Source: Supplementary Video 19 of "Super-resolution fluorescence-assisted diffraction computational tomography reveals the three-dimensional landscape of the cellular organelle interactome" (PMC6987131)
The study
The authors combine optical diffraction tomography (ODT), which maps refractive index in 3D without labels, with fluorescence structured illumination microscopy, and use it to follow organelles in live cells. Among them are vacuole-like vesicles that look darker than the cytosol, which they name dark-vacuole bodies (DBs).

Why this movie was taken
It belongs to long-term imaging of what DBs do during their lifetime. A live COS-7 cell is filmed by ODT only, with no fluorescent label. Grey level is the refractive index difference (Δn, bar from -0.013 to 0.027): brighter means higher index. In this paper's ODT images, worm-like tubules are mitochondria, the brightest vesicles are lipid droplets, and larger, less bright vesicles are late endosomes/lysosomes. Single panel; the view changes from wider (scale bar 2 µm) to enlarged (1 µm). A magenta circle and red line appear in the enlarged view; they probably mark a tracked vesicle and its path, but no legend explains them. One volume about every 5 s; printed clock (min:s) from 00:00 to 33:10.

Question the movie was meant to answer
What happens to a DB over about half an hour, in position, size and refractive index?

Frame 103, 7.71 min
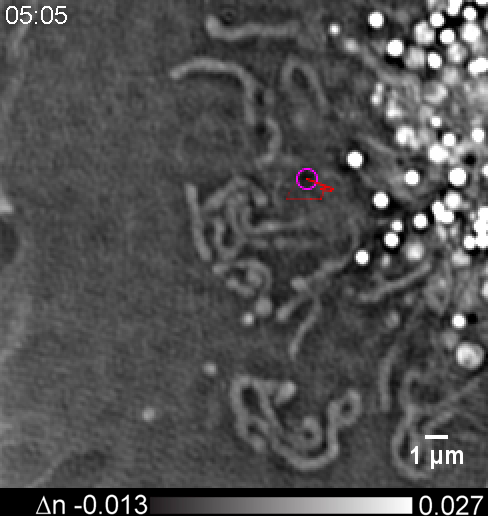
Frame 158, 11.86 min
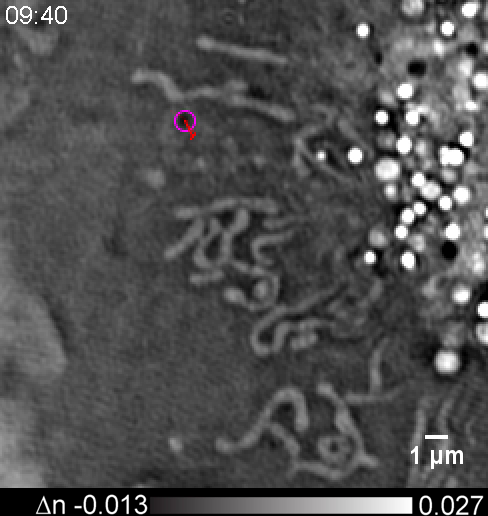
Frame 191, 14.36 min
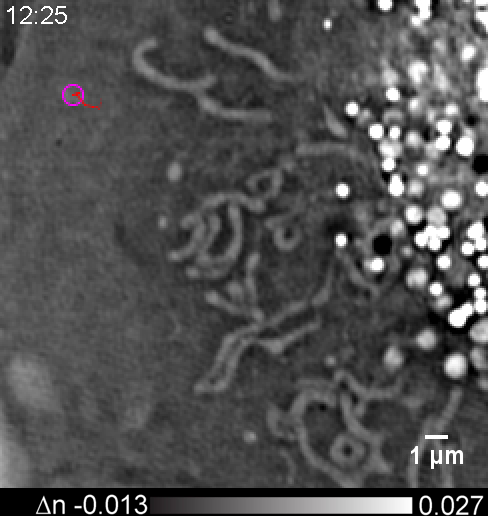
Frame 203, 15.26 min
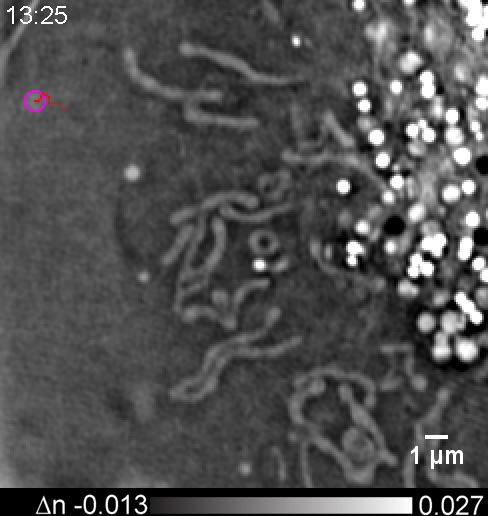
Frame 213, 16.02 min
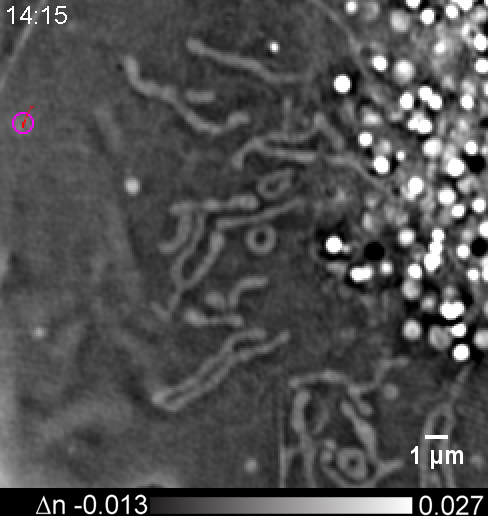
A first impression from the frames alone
The tracked DB loses its dark lumen in steps and then reads denser than the cytosol. Frames and notes: the DB is strongly dark until about 06:50. It loses about half its contrast within 40 s near 07:00 while narrowing, holds a plateau to 09:40, then fades through the cytosol index at about 11:00. The marked body is a faint dense vesicle for the remaining 22 min. The nearby mitochondrion keeps its contrast, which argues against a general focus change. Established: macropinosomes and endosomes can shrink and concentrate by exporting ions, with water following. Inference: a two-stage loss with a plateau suggests discrete events (channel opening, fusion with a dense vesicle, a maturation switch) rather than steady leakage. Water loss alone should shrink the vesicle strongly as the index rises, so comparing volume with excess dry mass would separate dehydration from added content. If identity holds, 'dark' is a stage and not an organelle class.

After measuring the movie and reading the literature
Dark vesicle fades, then reads denser than cytosol
In one tracked case (1 of 1 in this movie), a watery-looking vesicle fades over about four minutes and its mark then sits on a denser-than-cytosol vesicle; the authors already report and plot this, and the movie cannot prove that it is one vesicle throughout or show why it changes.

What cannot be tested comes first. The film has one display plane, no label and a clipped grey scale, so neither the identity of the vesicle across its crossing nor the cause of its change can be settled. Everything below concerns one tracked vesicle.

A dark-vacuole body leaves the crowded perinuclear zone and enters organelle-poor cytoplasm. Its contrast is about -72 grey levels until about 06:40, about -40 by 07:30, nearly level to 09:40, zero at about 11:00, and positive for most of the last 22 minutes. A ramp-plateau-ramp beats a line. The lumen is clipped until about frame 122, so the first step's onset and size are unknown. The vesicle does not narrow: fitted width stays constant while depth halves, which gives no support to simple water loss at that time.

The discrete-switch reading is not supported. The same vesicle faded and recovered at frames 83-86 and 99-107 while the field stayed sharp, so in-plane contrast can change reversibly, most simply by axial movement. Fading is common: a second vacuole here, the tracked one in Video 20 and the large one in Video 27 fade without turning pale in view. Inversion appears in 0 of 3 other movies opened.

Identity is weakest at the crossing. From about 10:25 to 11:00 the marker lies beneath a mitochondrion whose shadow is nearly as dark as the vesicle, and in frame 174 the darkest patch stays behind, though it is mostly shadow. I first took a pale patch beside the marker at this time as a docked or separate vesicle. A control went against that: the same peaks surround the isolated dark body earlier, in 9 of 13 and 5 of 9 frames. I withdraw it, and lower the fusion reading to about 8%. One vesicle converting remains likeliest, about 55%; a manual handoff is about 30%.

The source paper already reports this. It states that 3 of 26 bodies became late endosomes or lysosomes, cites this movie, and Fig. 5d plots this vesicle's trough becoming a peak. The montage skips 09:10 to 11:30, and tracking was manual. Fig. 6 gives marker fractions, not a time course. The nearest other paper opened describes macropinosomes shrinking and concentrating through ion exit; shrinkage is not seen in this fade. What is left is a caution about one example track, which the 3D stacks could resolve.

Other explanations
(a) Handoff, about 30%: the DB fades, leaves the plane or collapses, and the hand-placed marker passes to another pale vesicle. For: the darkest patch stays behind at 173-174; the marker moves ~10 native px (~0.9 µm) per frame at 173-175; manual TrackMate; Fig. 5d skips 09:10-11:30. Against: the patch left behind is largely mitochondrial shadow, which persists to frame 191; the pale patch that seemed to be a separate vesicle failed its control, so no pre-existing partner is shown.
(b) Axial movement contributing to the steps, about 40% (not exclusive): constant width with falling depth and two reversible fades. Untested, no z data. Against as the whole story: 22 min of positive contrast.
(c) Global focus change or display drift, under 5% for 06:30-11:05: field median 73-75, mitochondrial metric steady, only the last frame repeated.
(d) Discrete switch (channel opening), under 10% as something this film supports: onset clipped, z uncontrolled.
(e) Docking/fusion with a dense vesicle, about 8%: its only direct pixel support was the pale patch, now withdrawn.

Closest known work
PMC6987131 (opened): same movie, vesicle and conclusion. Left as new: only cautions (clipped onset, constant width, two reversible fades, an unresolved interval at the crossing).
PMC9203271 (opened, passages): macrophage macropinosomes shrink to ~20% of volume while luminal dextran signal rises ~50%, needing Na+ and Cl- exit; ClC-7 acquired later, probably by lysosome fusion. Same: a watery vacuole maturing and concentrating. Different: labelled, macrophages, clear shrinkage, no index.
PMC9630563 (not opened, abstract opening only): review of ion channels in macropinosome resolution.
PMC13559529 (opened by keyword): ODT review; no dark-vacuole passage returned.

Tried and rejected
Pale patch as a docked or separate vesicle: rejected, the isolated DB gives equal peaks. Its control below the mitochondrion after the marker left gave >=9.4 in 7% of profiles, against 21% at 168-173, so mitochondrial ringing alone is not the whole patch, but the DB halo suffices. Ring at 176-177: not used, overlay pixels were filled in. Dehydration and dry-mass test: clipped before 122, spot near resolution; amplitude x sigma^3 of the pale body falls about twofold later, opposite to simple water loss at fixed mass, but early fits are contaminated by mottle. Handoff as proven: rejected. Global defocus: rejected for the window. Fits at 159-172 are distorted by the shadow. Automated tracking of the second DB jumped outside about frames 282-291; its fade rests on viewing.

